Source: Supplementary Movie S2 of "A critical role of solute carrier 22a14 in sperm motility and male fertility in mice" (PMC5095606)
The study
The authors made mice lacking the gene Slc22a14, which encodes a predicted transmembrane transporter of the organic anion/cation family, using CRISPR/Cas9 to delete exons 7 to 9. They examine the testis, the sperm and the fertility of these mice to learn what the protein does.

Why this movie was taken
It belongs to the sperm motility analysis and is the knockout half of a pair; Movie S1 shows wild-type sperm. Epididymal sperm from mature Slc22a14-/- mice were incubated in TYH medium at 37 °C for 0.5 h, placed in a pre-warmed 10-µm-high chamber and filmed with a digital camera on an Olympus IX-70 microscope. Transmitted light, one panel, no fluorescent marker or stain described. The authors sorted individual sperm by eye into motility classes from such videos. No clock or scale bar is printed; frame interval, duration and magnification are not stated.

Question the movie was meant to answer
How do epididymal sperm without Slc22a14 move, and what do they look like, in medium?

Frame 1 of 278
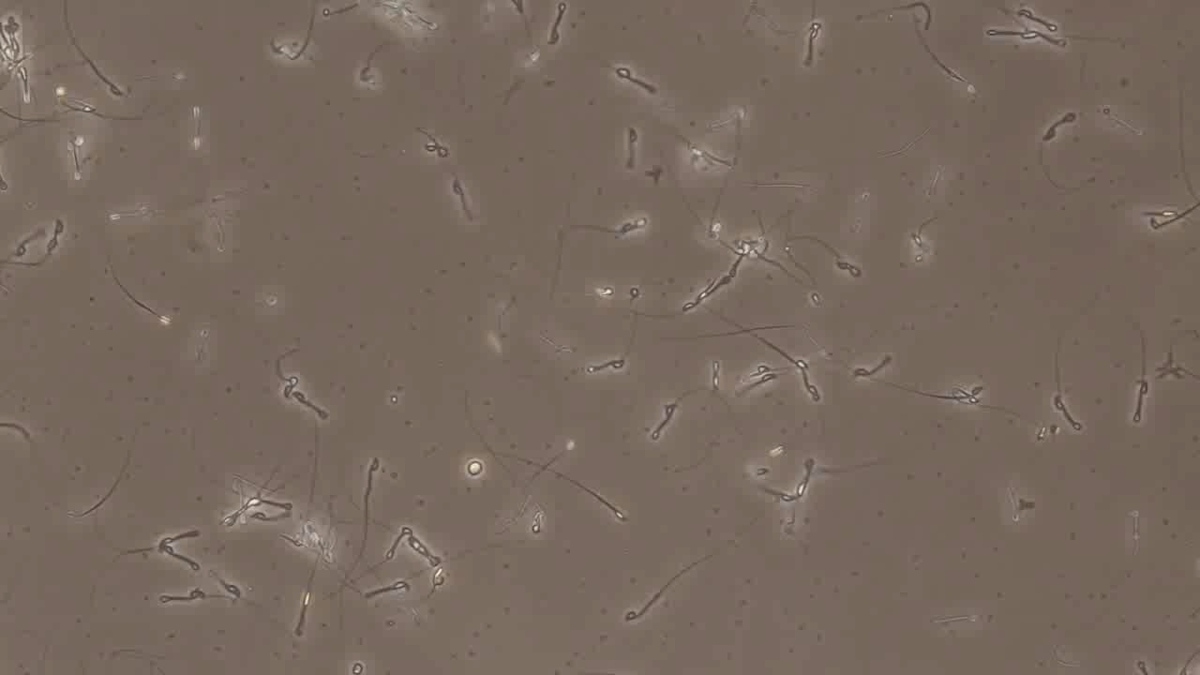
These are mouse epididymal sperm, each with a flat head joined to a flagellum. Mitochondria wrap the flagellum's thicker midpiece, the longer, thinner principal piece has a fibrous sheath, and a septin ring, the annulus, marks their junction. Normally dynein slides the axonemal doublets using ATP from glycolysis and mitochondria, and the bends travel tailward and push the cell forward. Medium containing bicarbonate and calcium, such as TYH, raises cAMP and supports that beating. The movie asks whether sperm lacking the predicted transporter Slc22a14 can still build a sound flagellum and swim with it.

Many of these sperm are already abnormal in shape. Several are reduced to a short, stiff-looking rod, probably the midpiece, with the head at one end and a knob or tight loop at the other, where the thin tail leaves at a sharp angle or doubles back. That position fits a kink at the annulus, perhaps around a retained cytoplasmic droplet; swelling in medium could also fold the tail there. The defect is not uniform, since other sperm extend nearly straight or gently curved tails, and some cells lie in tangled clusters. One frame shows form only, so whether these flagella beat or carry the cells forward remains open.

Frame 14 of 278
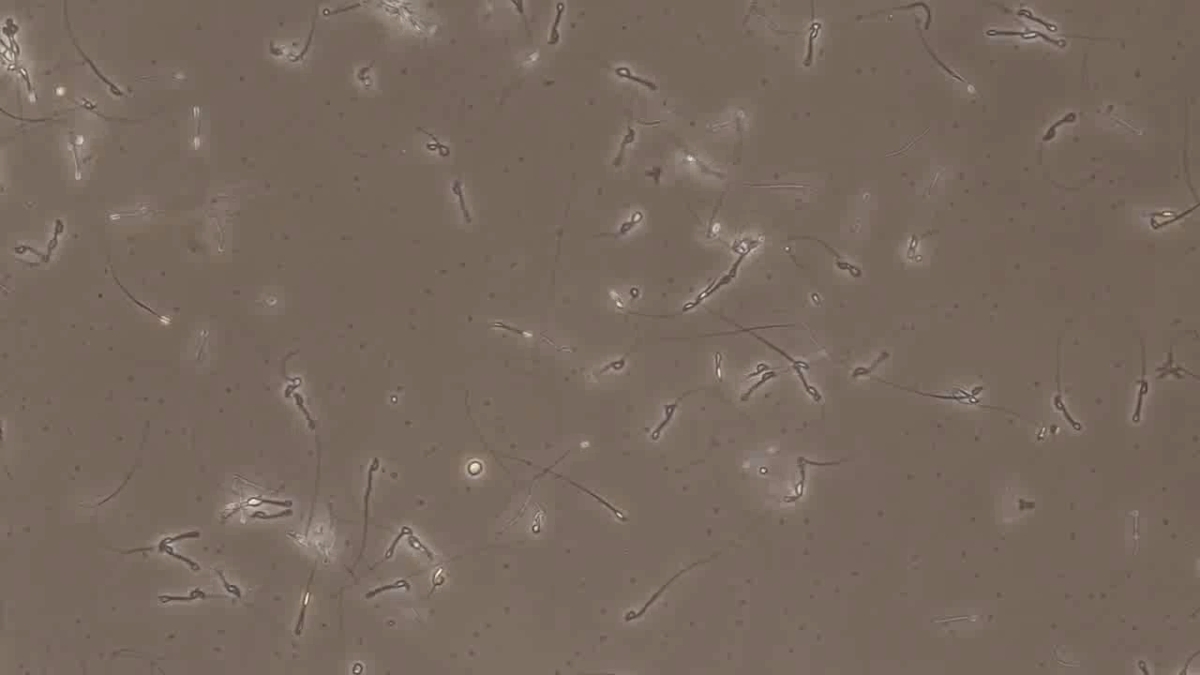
Some of these knockout flagella are active, so their dynein motors still have ATP and can bend the axoneme, but the bending yields little travel. Near the centre, one rod-shaped sperm tips almost end-on, stands upright and lies flat again close to where it began. A neighbour swivels about its knob while its thin tail changes course, and another turns and rises into focus while shifting about two thirds of a rod length. The joined pair lower down swings its rods together. Loose debris creeps slowly across the field, so the medium drifts and can carry unattached cells, but a steady drift cannot make a cell rock back and forth; that reversal is the sign of a beat.

The knob or fold persists in the moving cells, which favours a stable deformation over a passing bend of the beat. A tail held at an angle would probably direct its thrust off the head's axis and turn the cell rather than drive it forward. Many other sperm, including some with extended tails, barely move, perhaps because they are stuck to the glass, damaged or short of energy; these frames cannot separate those causes.

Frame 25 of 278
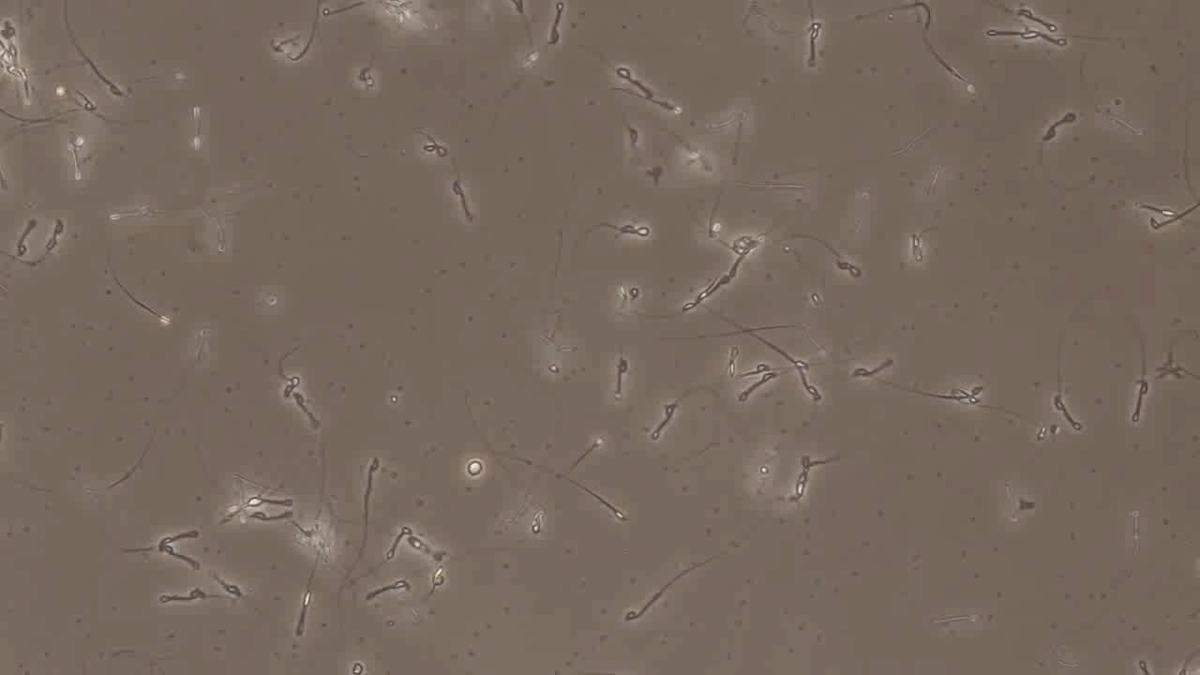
The active knockout sperm keep spending most of their beat on turning in place. The short rod-shaped cell near the centre runs through upright, flat, end-on and upright postures, one cycle in about eight frames, yet its knob stays almost where it was. Such regular tumbling points to sustained dynein activity whose thrust is misdirected, probably by the folded tail, although a tail tethered to glass could also make a cell pivot.

Its neighbour, briefly curved into a hook before turning end-on, does travel: it shifts by about a rod length as it turns. If that rod is the midpiece, it can still bend, so "stiff-looking" does not apply to every cell. Below them, a sperm with an extended tail swings its head to and fro while creeping forward by somewhat under half a rod length. In the joined pair at the far left, one rod swings about the shared end until the two lie nearly parallel. Many others stay put, including many with the knob, so deformity alone does not predict which flagella beat.

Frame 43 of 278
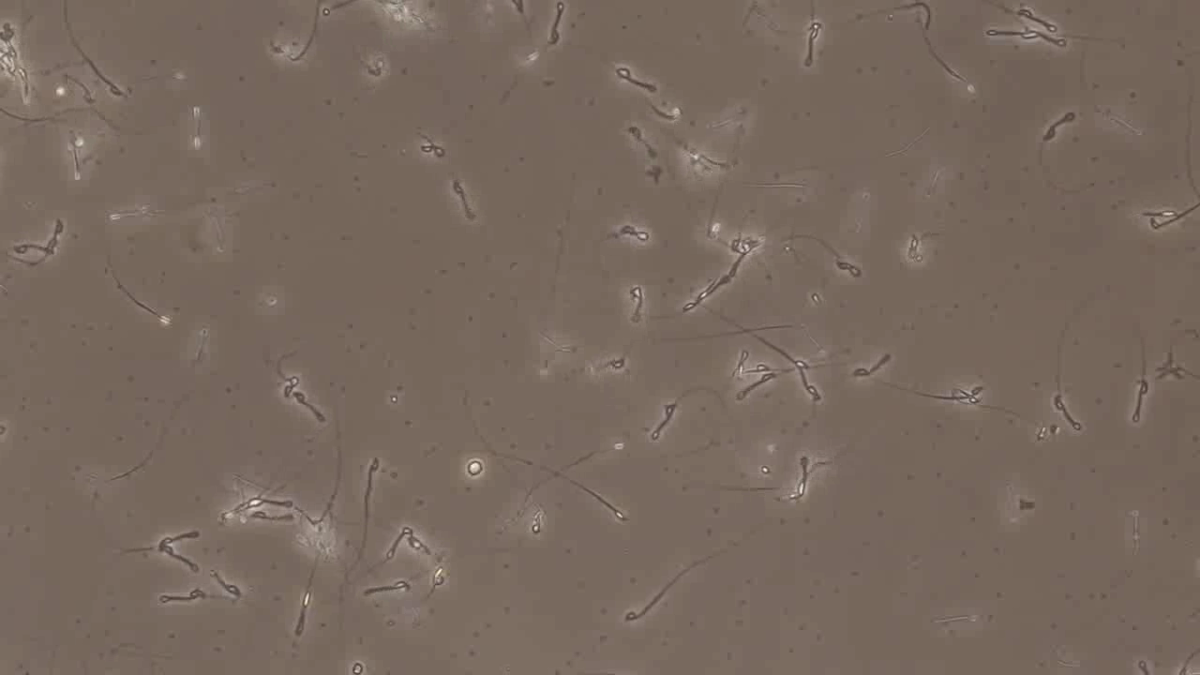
The knockout flagella that were active keep beating, and most strokes still go into rocking and turning. At the central cluster, one thin flagellum hooks outward while another hangs from the joined rods, and both change course as the rods stay put. That is direct evidence of active bending, and here the attachment to other cells, as well as any fold, probably absorbs the thrust.

The short tumbling sperm again passes through flat and upright postures around its knob every eight frames or so. A rod-shaped sperm in the upper left rocks about a nearly fixed position with a shorter cycle, near six frames, as a cell would if its own flagellum beat while tethered or sharply bent. In the far-left pair, one rod swings back out late in the interval, so their parallel arrangement was temporary.

The extended-tail sperm moves its head on by about half a rod length in the same direction as before, so its progress is slow but sustained. Free debris drifts the same way more slowly, so part of that gain may be carriage by the medium. Many other cells stay put.

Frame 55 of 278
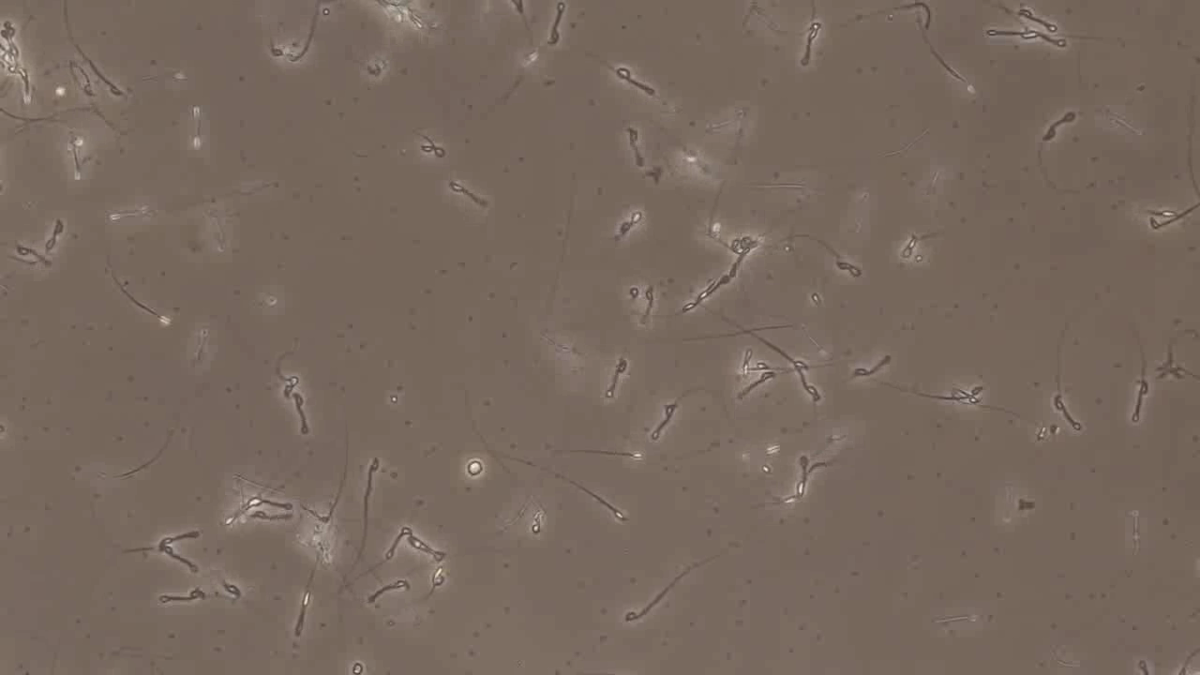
The beat in these knockout sperm persists, and it still mostly reorients cells rather than carrying them along. The central short sperm repeats upright, end-on and flat postures around a nearly fixed knob, and a neighbour rocks between flat and tilted. Another short cell swings its rod from side to side and reverses its curve, so this probable midpiece can bend both ways; it also edges along with the drift of the medium. At the central cluster, two thin flagella take turns in view, one hanging beside the rods and one hooking sharply outward, while the cluster stays in place. Their shafts are flexible, and dynein can still bend them strongly.

The extended-tail sperm keeps creeping in one direction with the tail trailing, covering roughly half a rod length. It outpaces most of the debris drifting the same way, so its flagellum probably adds some net thrust, perhaps because its tail is not folded back. Low energy or drag from the glass could explain its slowness. Many other cells stay put.

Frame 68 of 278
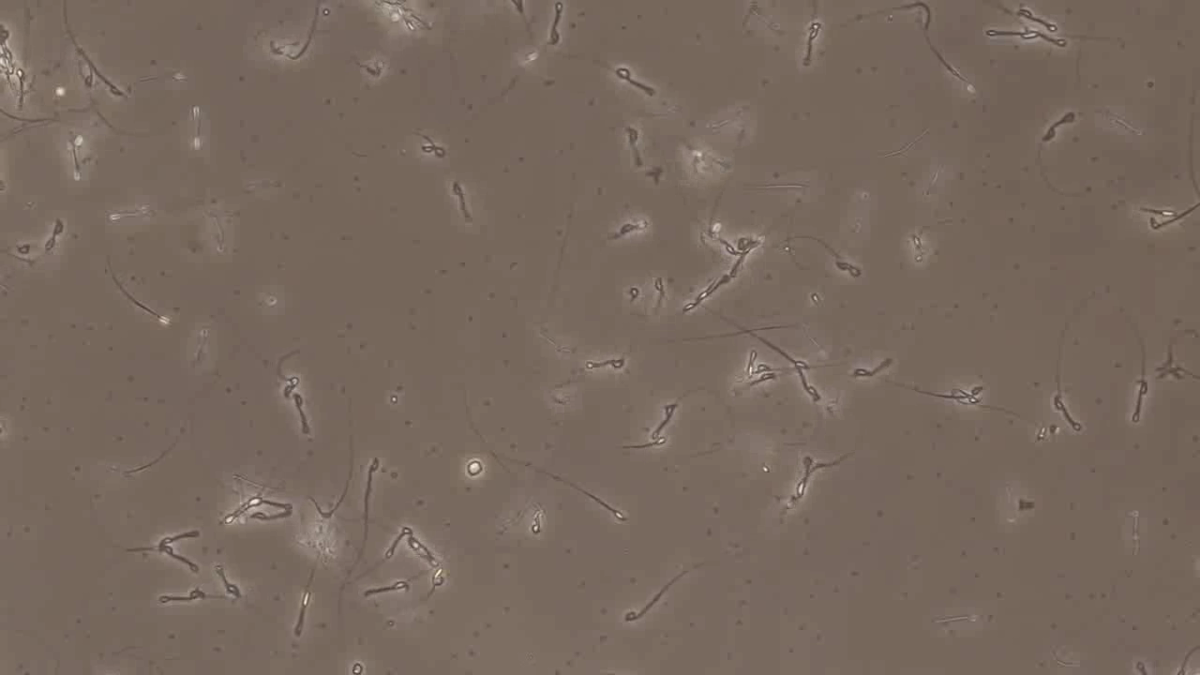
The beat in the active knockout sperm remains strong enough to bend flagella sharply, but most of them still turn in place. At the central cluster, one thin flagellum curls tightly while a second still hangs down, so at least two cells beat there; later a flagellum hooks to the opposite side while the joined rods stay put. Attachment to the cluster probably keeps these strokes from becoming travel, and because the flagella overlap I cannot say that any one of them bends both ways.

The central short sperm repeats its upright, end-on and flat cycle about the same knob, and the upper-left rod rocks between the same two tilts.

The extended-tail sperm creeps forward by about three quarters of a rod length, its head swinging from side to side, until it reaches a neighbour's head. It does not slow on the approach. It remains the clearest case of weak net thrust among the central cells, though the medium drifts the same way. Many other cells stay put.

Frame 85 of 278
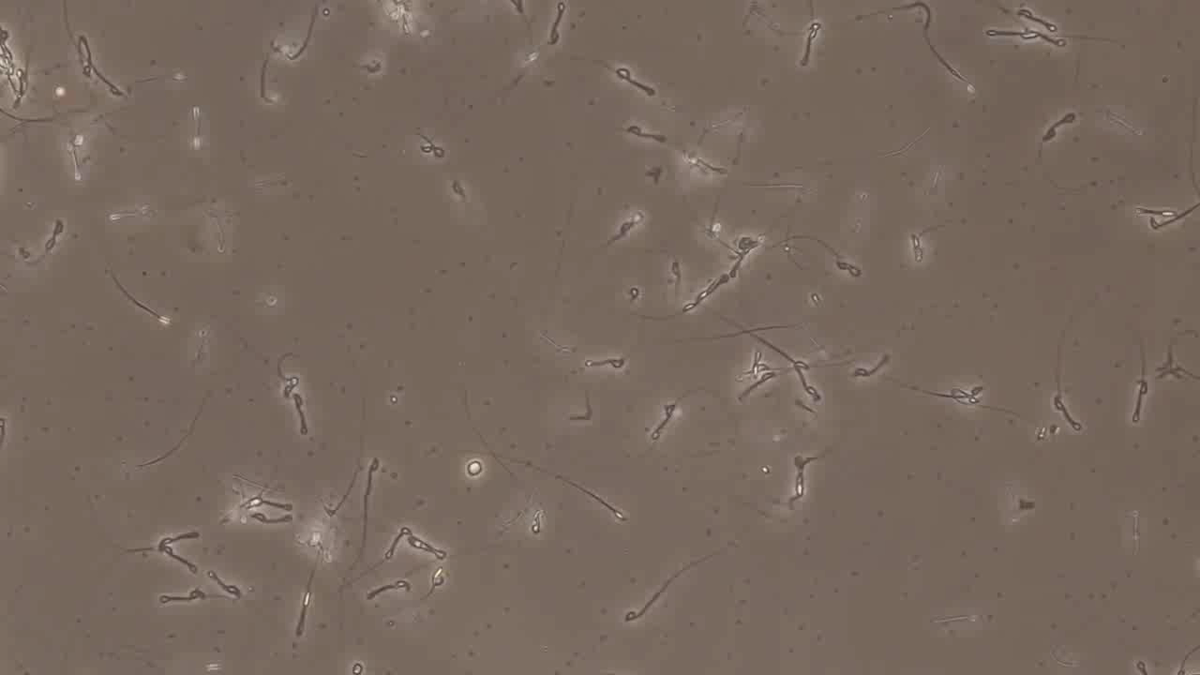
Two knockout sperm with extended tails now make real headway. Away from the clusters, near the upper left, a long-tailed sperm pulls clear of a larger clump head-first, its anterior shaft bending strongly, and gains more than a rod length across the direction in which debris drifts. Its flagellum therefore supplies the movement. The extended-tail sperm near the centre reaches its neighbour, slides along that cell's rod and emerges beyond it as a bright head; contact turns it but does not stop it.

Other cells mainly spin or tip. A short sperm drifts about half a rod length toward the lower end of the central cluster at about the pace of the medium, then makes little further headway while its rod keeps tilting. A thin flagellum sweeps out there, but the overlap leaves its owner unclear.

Below the central tumbling sperm, which continues its cycle, the hooked cell comes into focus as a hook and then an L, carrying a sharp bend through its changes of posture. The upper-left rod still rocks, and many other cells stay put.

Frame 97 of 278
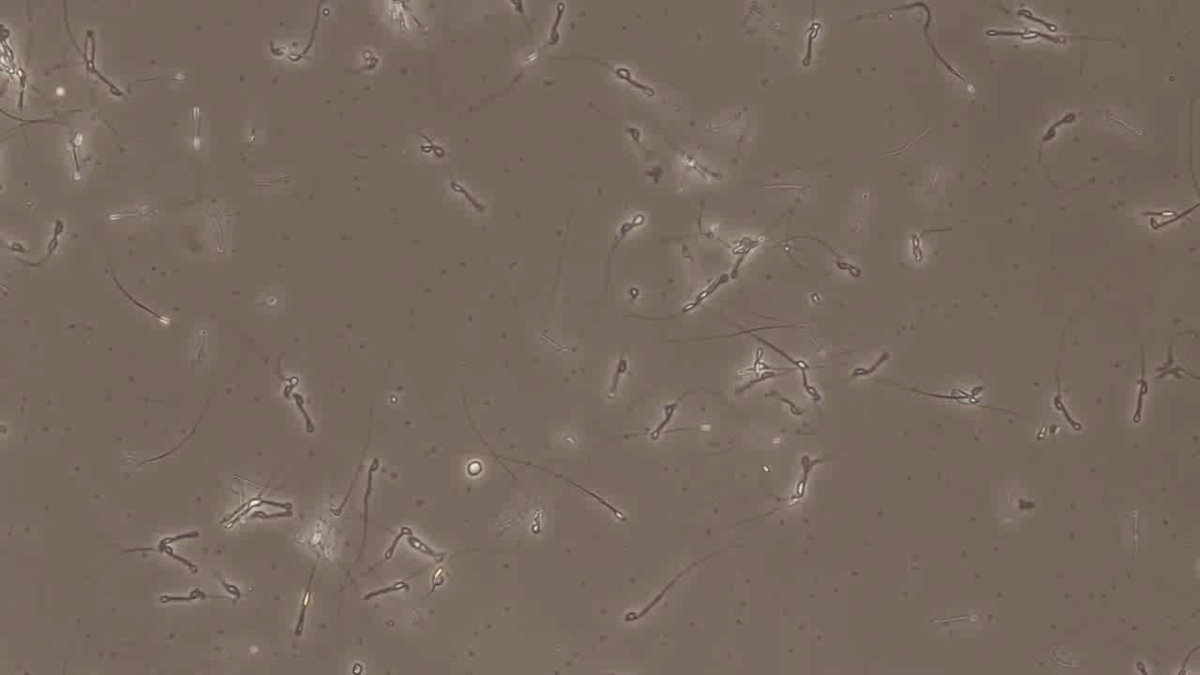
Knockout flagella can still drive travel when the tail is extended. The lone long-tailed sperm near the upper left gains about a rod length, whipping between a near-straight and a hooked shape, in a direction that drifting debris does not take. Near the centre, the extended-tail sperm leaves the neighbour it had slid across and moves on almost a rod length, its tail still trailing past that cell.

Below the central clusters the beat goes nowhere. A thin flagellum closes against a rod to form a narrow loop and swings open again, while a second one sweeps from the rod's lower end. Two processes at once are best explained by two adherent sperm, whose thrust is lost to the attachment.

The central tumbling sperm runs about one and a half of its regular cycles, flat to upright to flat and up again, around the fixed pivot. The L-shaped cell below it looks nearly straight, then hooked, which weakens my claim that its sharp bend is permanent, though viewing angle could hide a fold. Many others stay put.

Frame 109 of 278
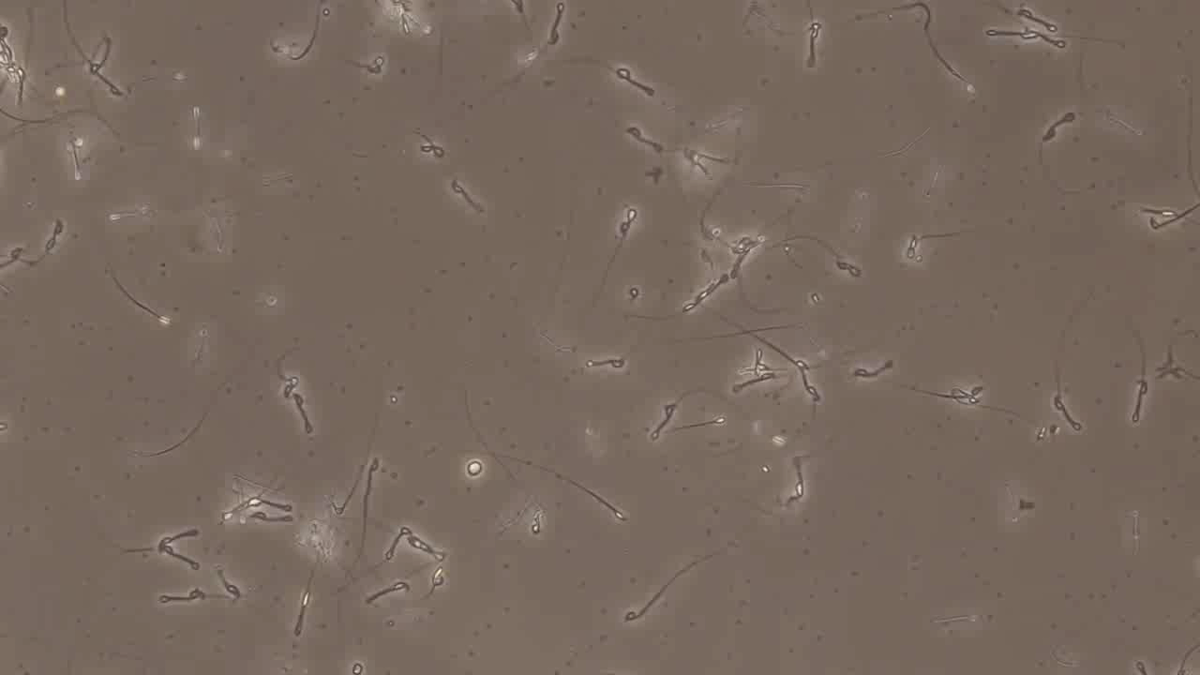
The two extended-tail knockout sperm keep moving on while the knobbed cells turn in place. Beside the short sperm it had slid across, the extended-tail cell's bright head edges away with a straight shaft trailing behind, gaining somewhat under half a rod length as it sharpens into focus; overlap had hidden it but not stalled it. The medium drifts the same way, so only part of this need be thrust. The lone swimmer near the upper left crosses toward a fixed cell against the drift, by close to a rod length, its shaft bending strongly, so its travel must be its own.

At the adherent pair below the clusters, one thin flagellum closes against the rod and reopens while another sweeps from the lower end, and the pair is not carried along. The central tumbling sperm completes another cycle around its knob. A short curved cell at the lower cluster shrinks to a spot and fades, most simply by tipping out of the focal plane, so its loss is not evidence of swimming away. Many others stay put.

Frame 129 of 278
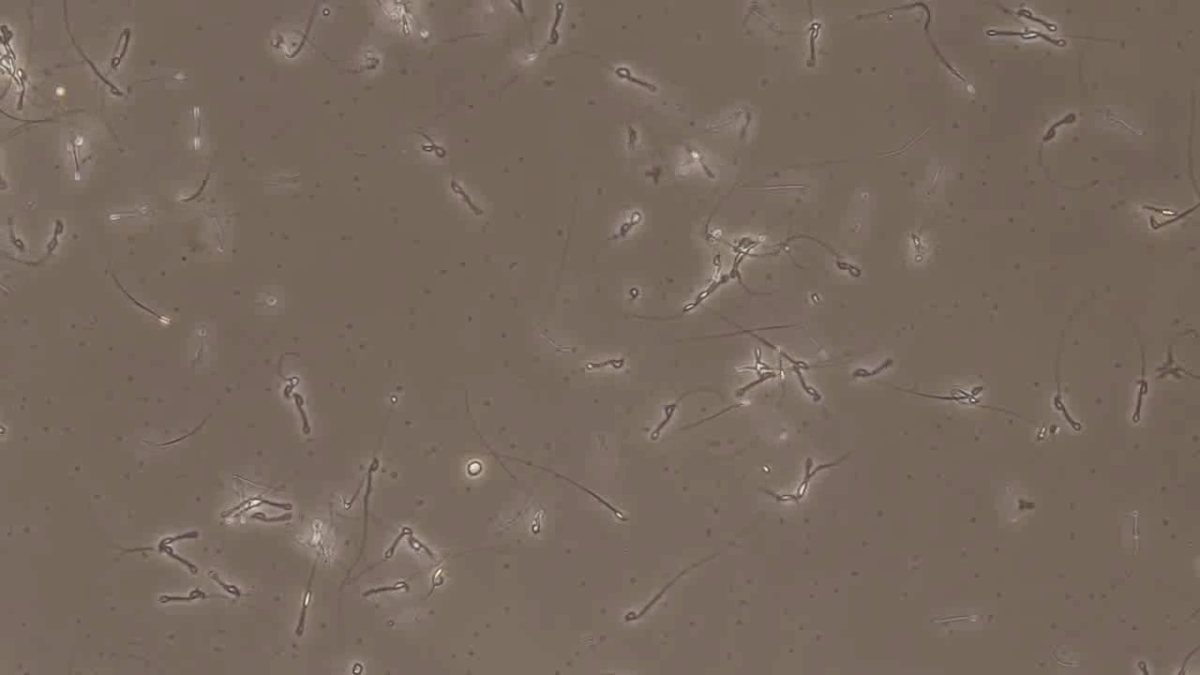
Two knockout sperm deliver sustained net thrust. The lone long-tailed sperm near the upper left gains about a rod and a half, moving left head-first while free debris drifts the other way; its shaft swings between opposite curves, so an axoneme lacking Slc22a14 can still bend and push. The extended-tail sperm near the centre creeps on in nearly the same direction, gaining just under a rod length as it nears the lower cluster, partly helped by the drift. The pace is still feeble, so a fold cannot be the whole defect; low energy supply or surface drag remain possible.

The folded or tethered cells mostly lose their stroke to turning. The central tumbling sperm alternates flat and end-on around its knob. The hooked cell below it is straight, tipped, then sharply hooked again before fading, and it has shifted most of a rod length while it turned.

At the lower cluster, a short rod swings into focus, joins the others in an inverted V, then tips upright, which supports reading the earlier disappearance there as tilting. Many other cells stay put.

